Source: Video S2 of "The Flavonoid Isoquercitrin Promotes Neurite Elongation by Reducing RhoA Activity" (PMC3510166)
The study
The authors culture NG108-15 cells, a mouse neuroblastoma/rat glioma hybrid line, with or without isoquercitrin, alone or combined with drugs that act on the RhoA/Rho kinase pathway. They film the cells and measure neurite length per cell, proliferation and RhoA activity.

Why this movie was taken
It is the control, without isoquercitrin or Rho pathway drugs, for companion movies of treated cells. The paper's control is carrier only (2 µl/ml DMSO). Cells were seeded on laminin-coated plastic or chambered glass at 10^4 cells/cm2 in medium with 10% serum. It is a single greyscale transmitted-light field from a Cell-IQ automated imaging system, with no fluorescent marker. Filming began about one hour after seeding and lasted about 48 h; the printed clock runs from 0 h to about 46 h 40 min. One imaging cycle took at most 12 min. No scale bar is visible in the first and last frames.

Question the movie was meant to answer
What do control cells do over two days in shape, processes and number, as a baseline for the treated cultures?

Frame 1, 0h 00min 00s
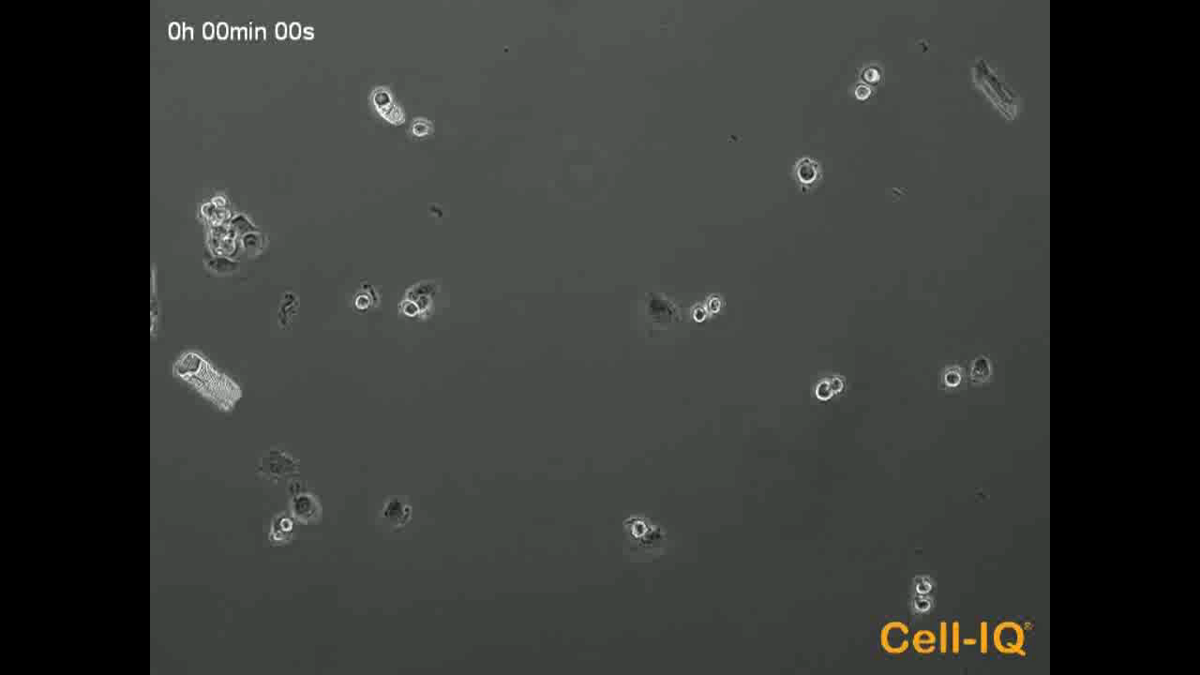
NG108-15 cells, a neuroblastoma-glioma hybrid, divide like tumour cells yet can grow neurites like neurons. Both abilities depend on the cytoskeleton. In neuron-like cells generally, integrins grip laminin, Rac and Cdc42 drive actin protrusion at the edge, and microtubules extend into a protrusion to stabilise it as a neurite. RhoA, acting through Rho kinase, opposes this by activating myosin II, which pulls the cell round and retracts processes; it also helps cells round up and cleave in division. These carrier-only controls will show how the cells balance spreading, neurite growth and proliferation in serum, which itself supplies RhoA activators such as lysophosphatidic acid.

About an hour after seeding, the cells are still attaching. Many remain compact spheres with bright phase rims, so they are thick and barely spread, while others have already flattened into darker, thin patches with irregular margins, meaning adhesion is proceeding unevenly. No cell has a clear neurite. The population is sparse, mostly singles and pairs plus one clump; the pairs could be recent daughters or cells that were never separated at plating, and one frame cannot tell. The few straight-sided, striated bodies are probably not cells and should not be counted as processes.

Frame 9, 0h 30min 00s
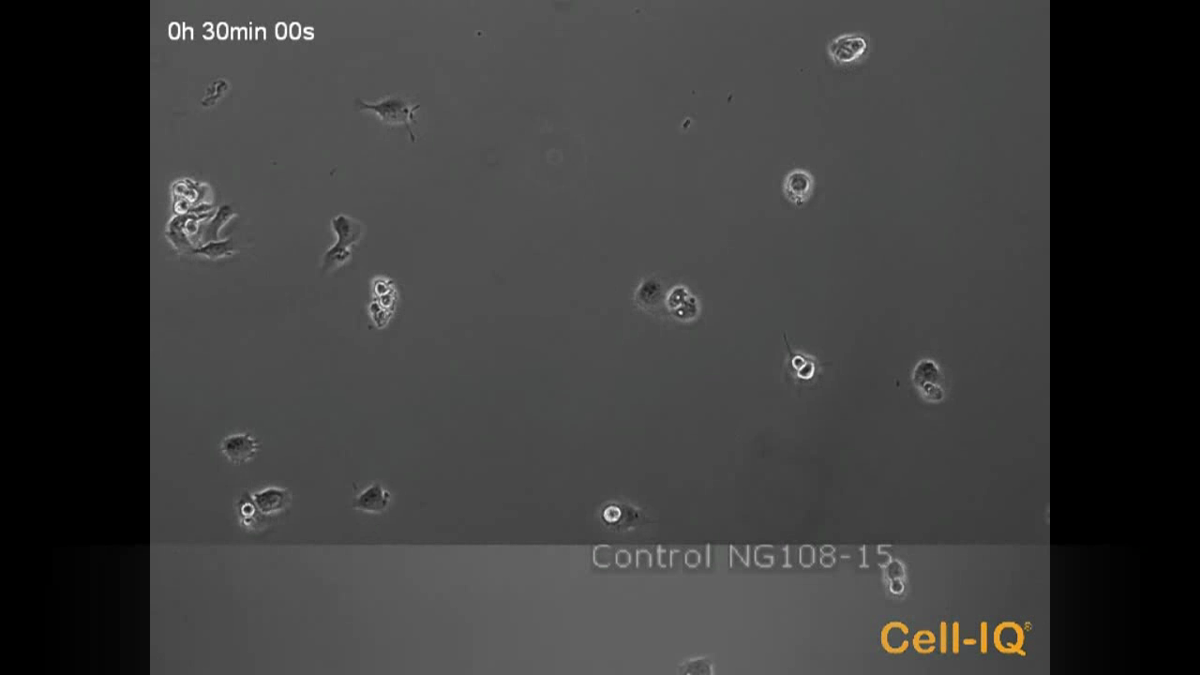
The cells are turning their first contacts with laminin into real adhesion, and some are already starting processes. The small cell near the upper left spread into an irregular patch by 20 min, then grew several pointed extensions by 30 min. Over those last 10 min, a still-round pair sent out a thin process about a cell diameter long. Another flat cell has a fringe of short spikes. Actin bundles probably drive these extensions; whether microtubules have entered to make them neurites cannot be seen.

Spreading remains uneven and perhaps reversible. The two bright spheres beside the central flat cell have flattened into a darker, two-lobed body, which looks like joint spreading rather than fusion or division. The uppermost pair spread by 20 min but looks more compact at 30 min, possibly from actomyosin contraction. Other cells stay round. No clear division is visible. The striated bodies have gone, supporting loose, drifting material rather than attached cells.

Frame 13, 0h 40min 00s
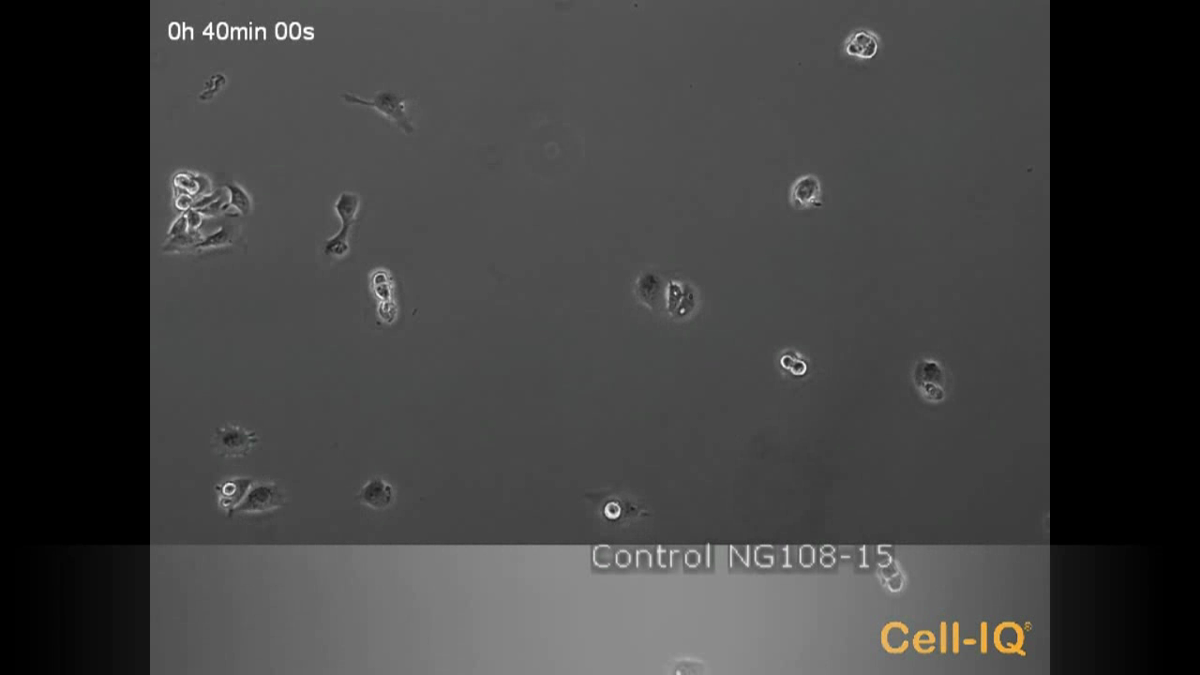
The cells are testing the laminin and keeping only some of their protrusions. The round pair right of centre has lost the thin process it sent out before 30 min, so that extension lasted no more than about 10–20 min. It was probably an actin-based probe that had not been stabilised by microtubules, and Rho kinase-driven myosin may have helped pull it in, though weak adhesion alone would also explain the loss. The flat cell at lower left has likewise lost its points and become rounder, and the uppermost pair is more compact still, which supports contraction.

Other cells are gaining ground. The upper-left cell has gone from several points to two main opposite extensions, an early sign of polarity. The two-lobed body right of the clump has stretched into a dumbbell with a narrow bridge. It never rounded up beforehand, so two joined cells crawling apart, or one elongating cell, fits better than fresh division. The clump's edge cells are also spreading outward.

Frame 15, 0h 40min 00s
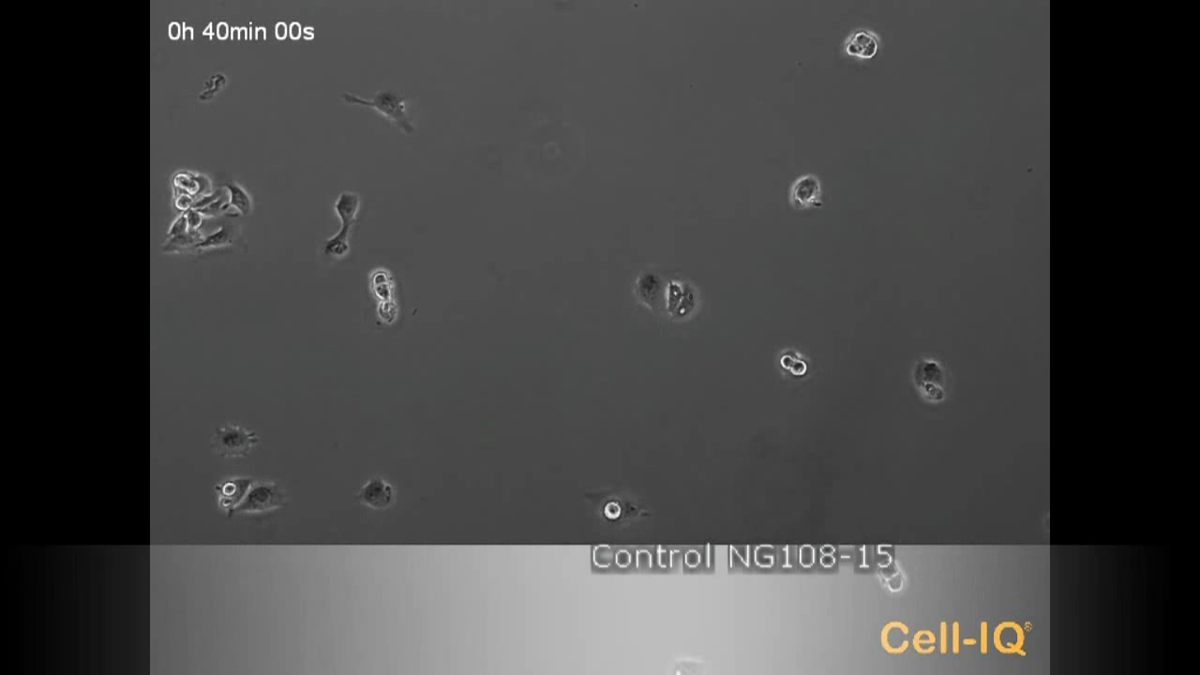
The cells show no change here: the clock still reads 0 h 40 min, and every cell, process and contact matches the previous frame, so this is the same moment of the culture shown again, with only the caption panel brightening. The repeat therefore says nothing about how stable the cells are. The two-ended cell at upper left, the dumbbell with its narrow bridge and the still-round pairs cannot be counted as having held their shapes for any extra time, and whether those extensions outlast the short-lived process that was lost earlier remains open until the clock advances.

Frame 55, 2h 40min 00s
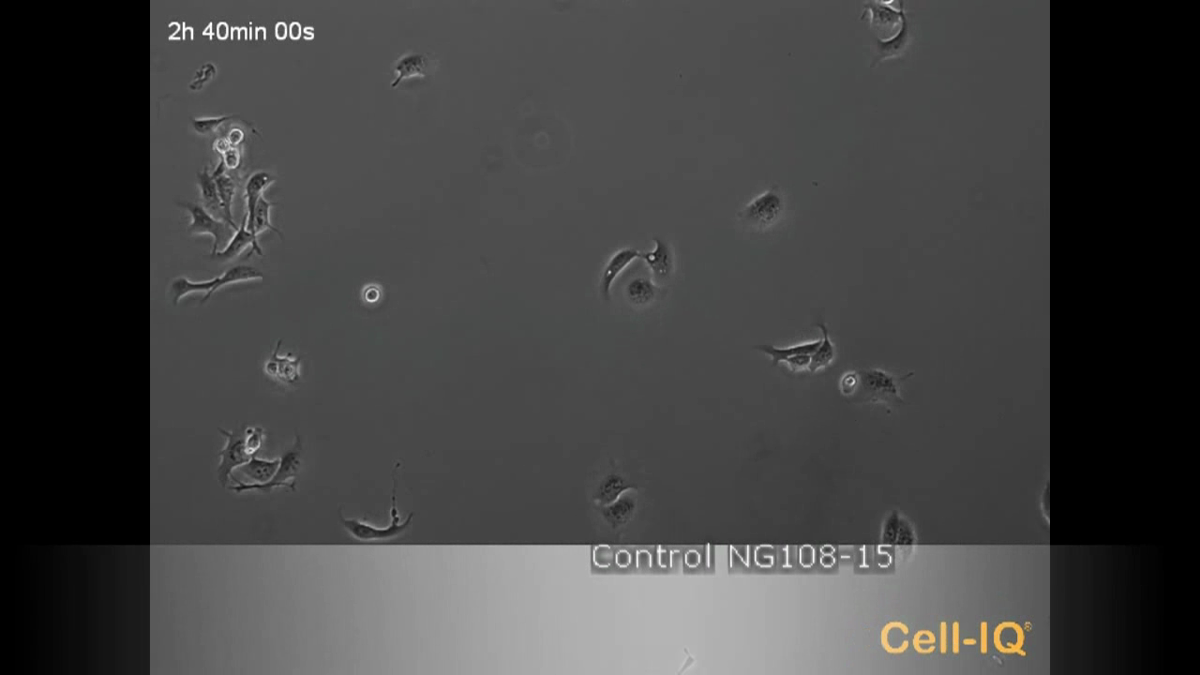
The cells have moved from attaching to crawling, and most now grip the laminin well enough to flatten, polarise and change neighbours. The round pair right of centre stayed compact until about 2 h, then spread into a multi-pointed group within 40 min. Flat cells are leaving the clump's lower side while its round cells remain bunched.

Processes are still mostly motile. The upper-left cell gave up its two-ended shape, stretched out again, and now has one short tail. The dumbbell was probably one elongating cell: it collapsed into a single body, then crawled to the clump. The longest process, a thin beaded one at lower left, probably formed as its cell body moved away from an anchored tip, so it may be a trailing tail rather than a true neurite.

One cell that had flattened and left its companions has rounded into a bright sphere since 2 h. This could be mitotic rounding or detachment; no cleavage is visible.

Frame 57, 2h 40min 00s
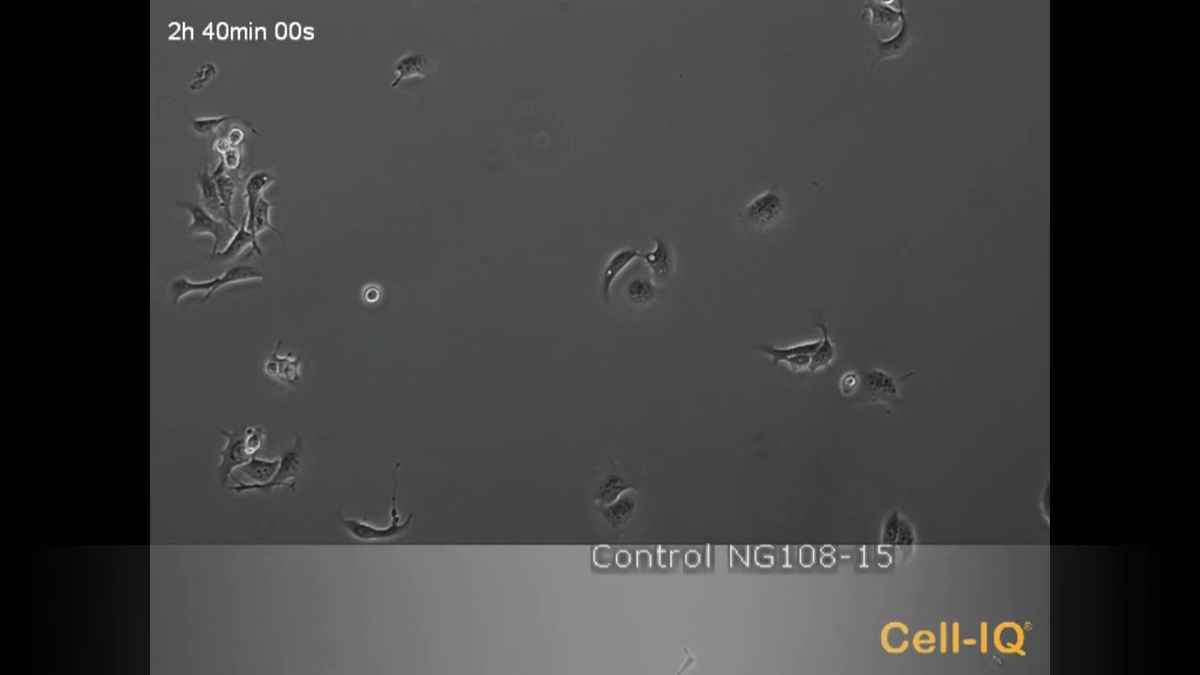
The cells did not change here: the clock still reads 2 h 40 min, and every cell body, process and contact matches the previous frame, with only the caption panel fading. This is the same moment of the culture shown again, so it adds no evidence that any shape is stable.

Two questions therefore stay open until the clock advances. The lone bright sphere cannot be said to have stayed round any longer. Cleavage into two daughters would show that it was in mitosis, whereas flattening again without dividing, or drifting away, would point to lost adhesion. Likewise, the thin beaded process at lower left has not been shown to persist: a trailing tail should snap back or be drawn in as its cell moves on, while a process that lasts and lengthens would look more like a neurite.

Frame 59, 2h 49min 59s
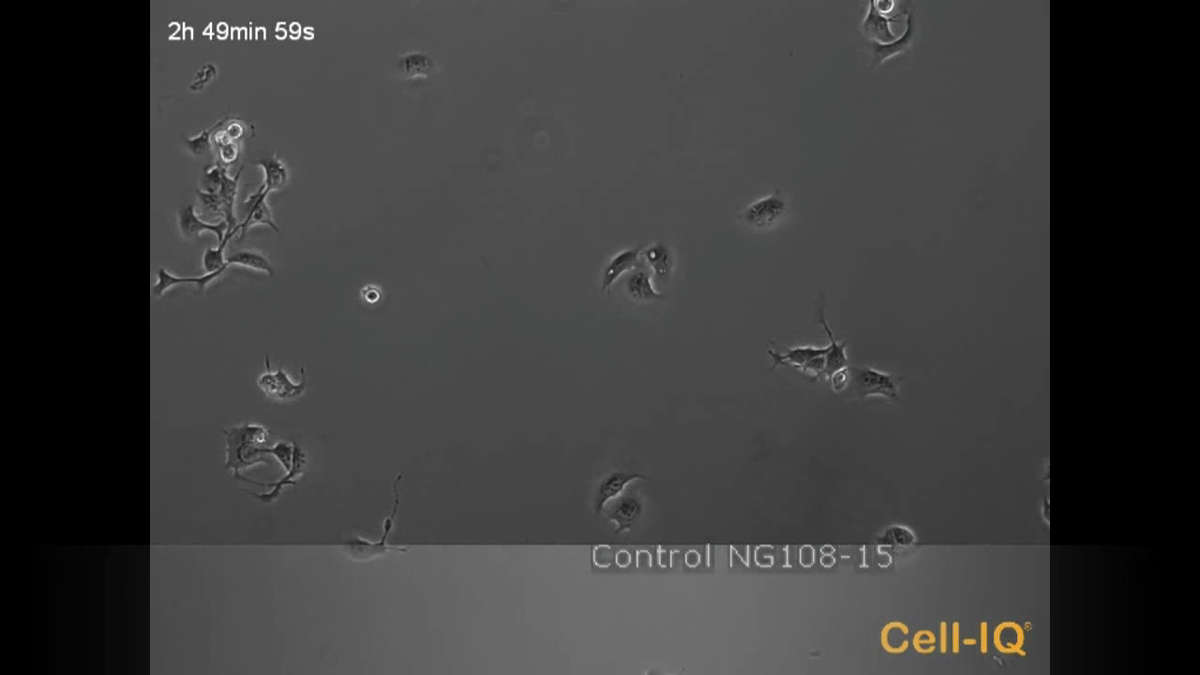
The cells keep crawling and remodelling their processes within a single 10 min step, so adhesion has not yet settled into stable neurite growth. The cell at upper left has pulled in its short tail and become a compact oval, consistent with contraction at a rear whose adhesions have released. In contrast, the multi-pointed group right of centre has pushed its upward process out to about twice its former length, with a forked end on its opposite side. The cell body at its base has barely moved, so the tip itself advanced, as in actin-driven protrusion or early neurite growth, rather than a tail being stretched.

The thin beaded process at lower left has survived, but its tip has moved in the same direction as its cell. It is probably being dragged, which weakens the idea of a firmly anchored tip and still favours a tail.

Cells in the central trio and the pair below it have developed concave edges and pointed corners, as expected when tension pulls the margin between adhesions. The lone sphere remains round and uncleaved, leaving mitosis or lost adhesion unresolved.

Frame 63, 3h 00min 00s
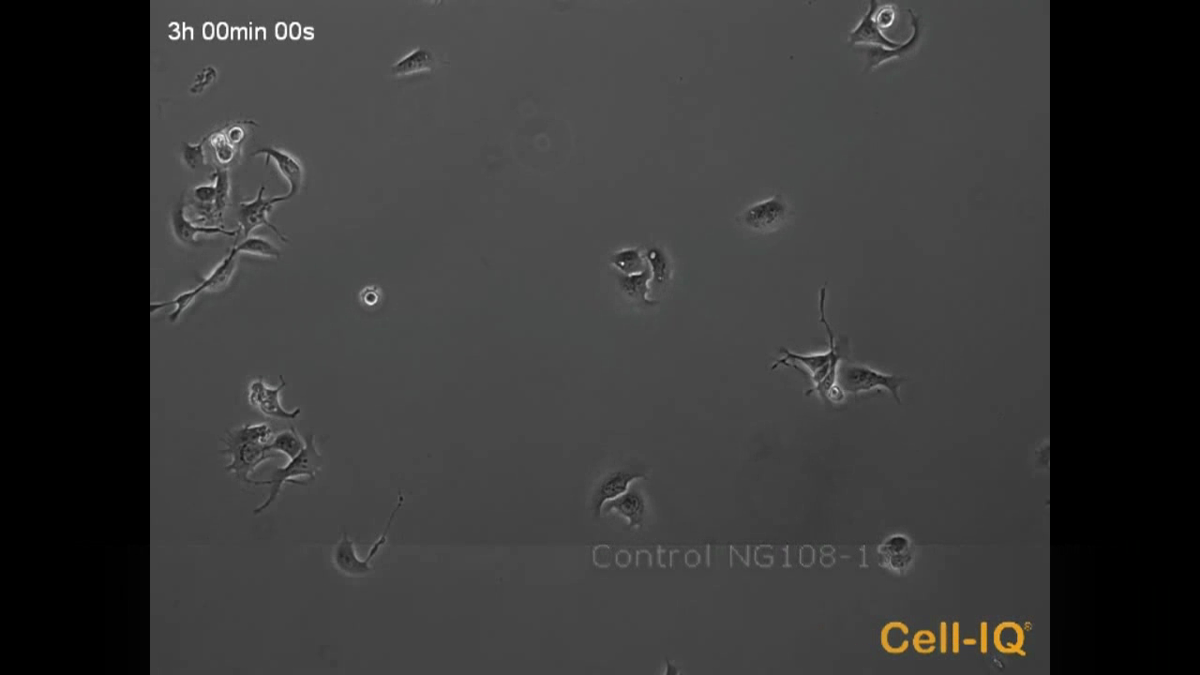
The cells are still motile, and extension in one cell coincides with retraction in its neighbour, so protrusion and contraction seem to be set locally rather than by a culture-wide signal. The upper-left cell, a compact oval ten minutes ago, has become a pointed wedge again, so its contraction was a brief phase of crawling. At the clump's edge one cell has stretched into a curved spindle and others into a chain, probably pulling against retained contacts. In the central trio, one cell has instead drawn in its pointed end and shortened.

The upward process right of centre persists, with its distal part now thicker. This could be a growth-cone-like region or cytoplasm moving along it, making it a better neurite candidate. The lower-left process has again shifted with its cell at similar length, supporting dragging; the fading caption makes its cell body harder to compare. The lone sphere remains uncleaved.

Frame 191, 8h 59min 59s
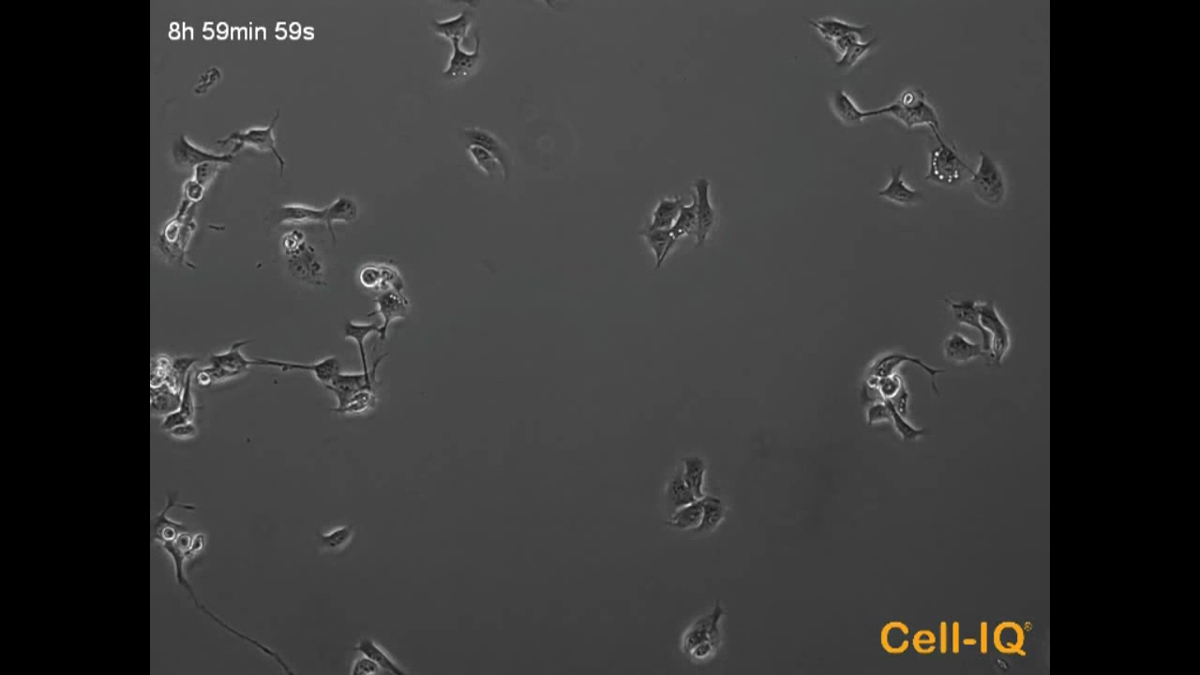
The control cells are now proliferating as well as crawling. One of the central trio rounded into a bright sphere by 4 h, was a touching pair at 4 h 40 min and respread, giving four cells. In the pair below, one cell was a sphere at 5 h and a pair at 5 h 20 min; the other was a sphere at 6 h and a pair about 20 min later, and four flattened cells remained by 7 h. Each sequence runs from sphere to two cells that respread, as expected of mitosis; in other animal cells Ect2 activates RhoA for both the rounding and the cleavage ring (PMC3763371). The lone sphere instead flattened by 3 h 20 min as a single cell, so it had probably loosened its grip and reattached.

Processes remain mostly temporary. The upward neurite candidate right of centre branched by 3 h 20 min but had gone by about 3 h 50 min, so even tip growth with branching did not stabilise it. Straight, taut links now join groups on the left, probably drawn out as attached cells separated. The longest process, at lower left, leaves the field; because its cells moved away from it after 8 h, towing may have lengthened it as much as growth-cone advance.

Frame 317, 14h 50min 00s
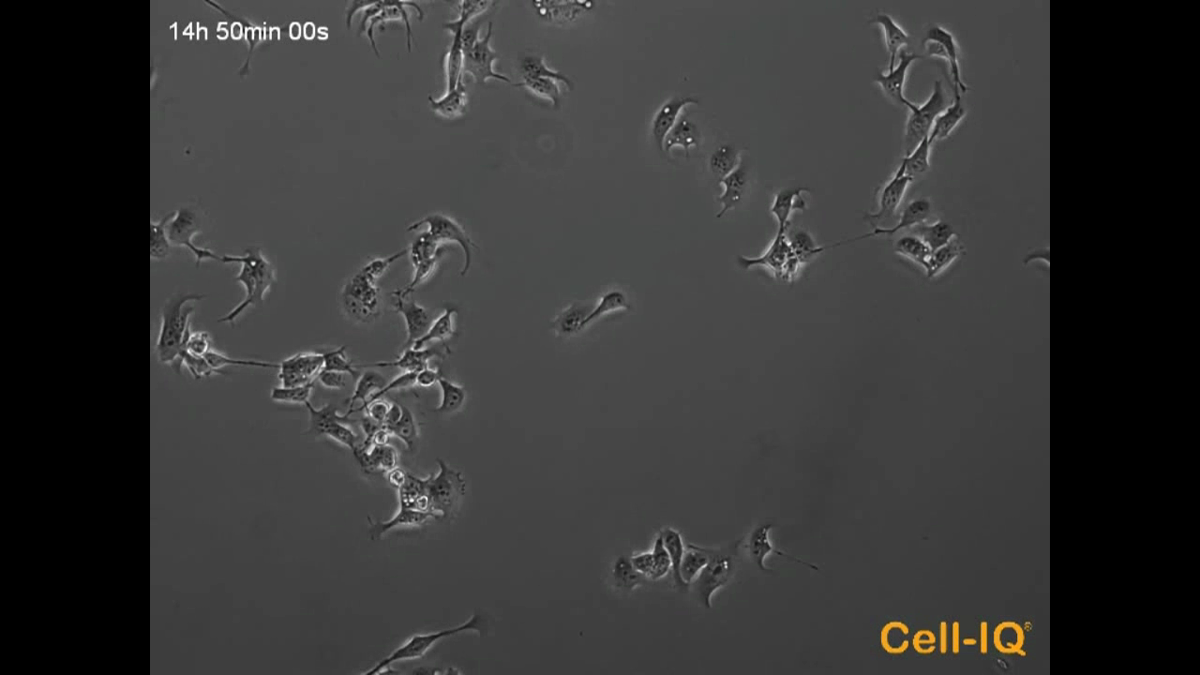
The cells are alternately linking up and pulling apart, forming a motile network rather than a settled array of neurites. In the left half, scattered groups joined by long, taut threads at 10 h had gathered into connected chains by 12 h. Crawling, cell–cell adhesion and actomyosin tension could all contribute. Around 13 h one cell body lay well away from the hub at the end of a straight process, which fits an attached process stretched as its cell moved off, though tip growth is not excluded. The long lower-left process lasted hours but was a remnant by 11 h 40 min and gone by 12 h, so even the longest extension was temporary.

Proliferation probably continues: on the left a sphere that joined a flat cell was two small bright cells by about 11 h 10 min, and three flattened cells, still linked by threads, lay there at 11 h 40 min. Rounding is not always division, though. Around 12 h two flat cells, one in each half of the culture's right side, turned bright and round and were flat single cells again within about 20 min. A sphere beside the lower-central group stayed round from before 11 h 40 min to 13 h 20 min, then spread without cleaving. These fit brief contraction or slow adhesion.

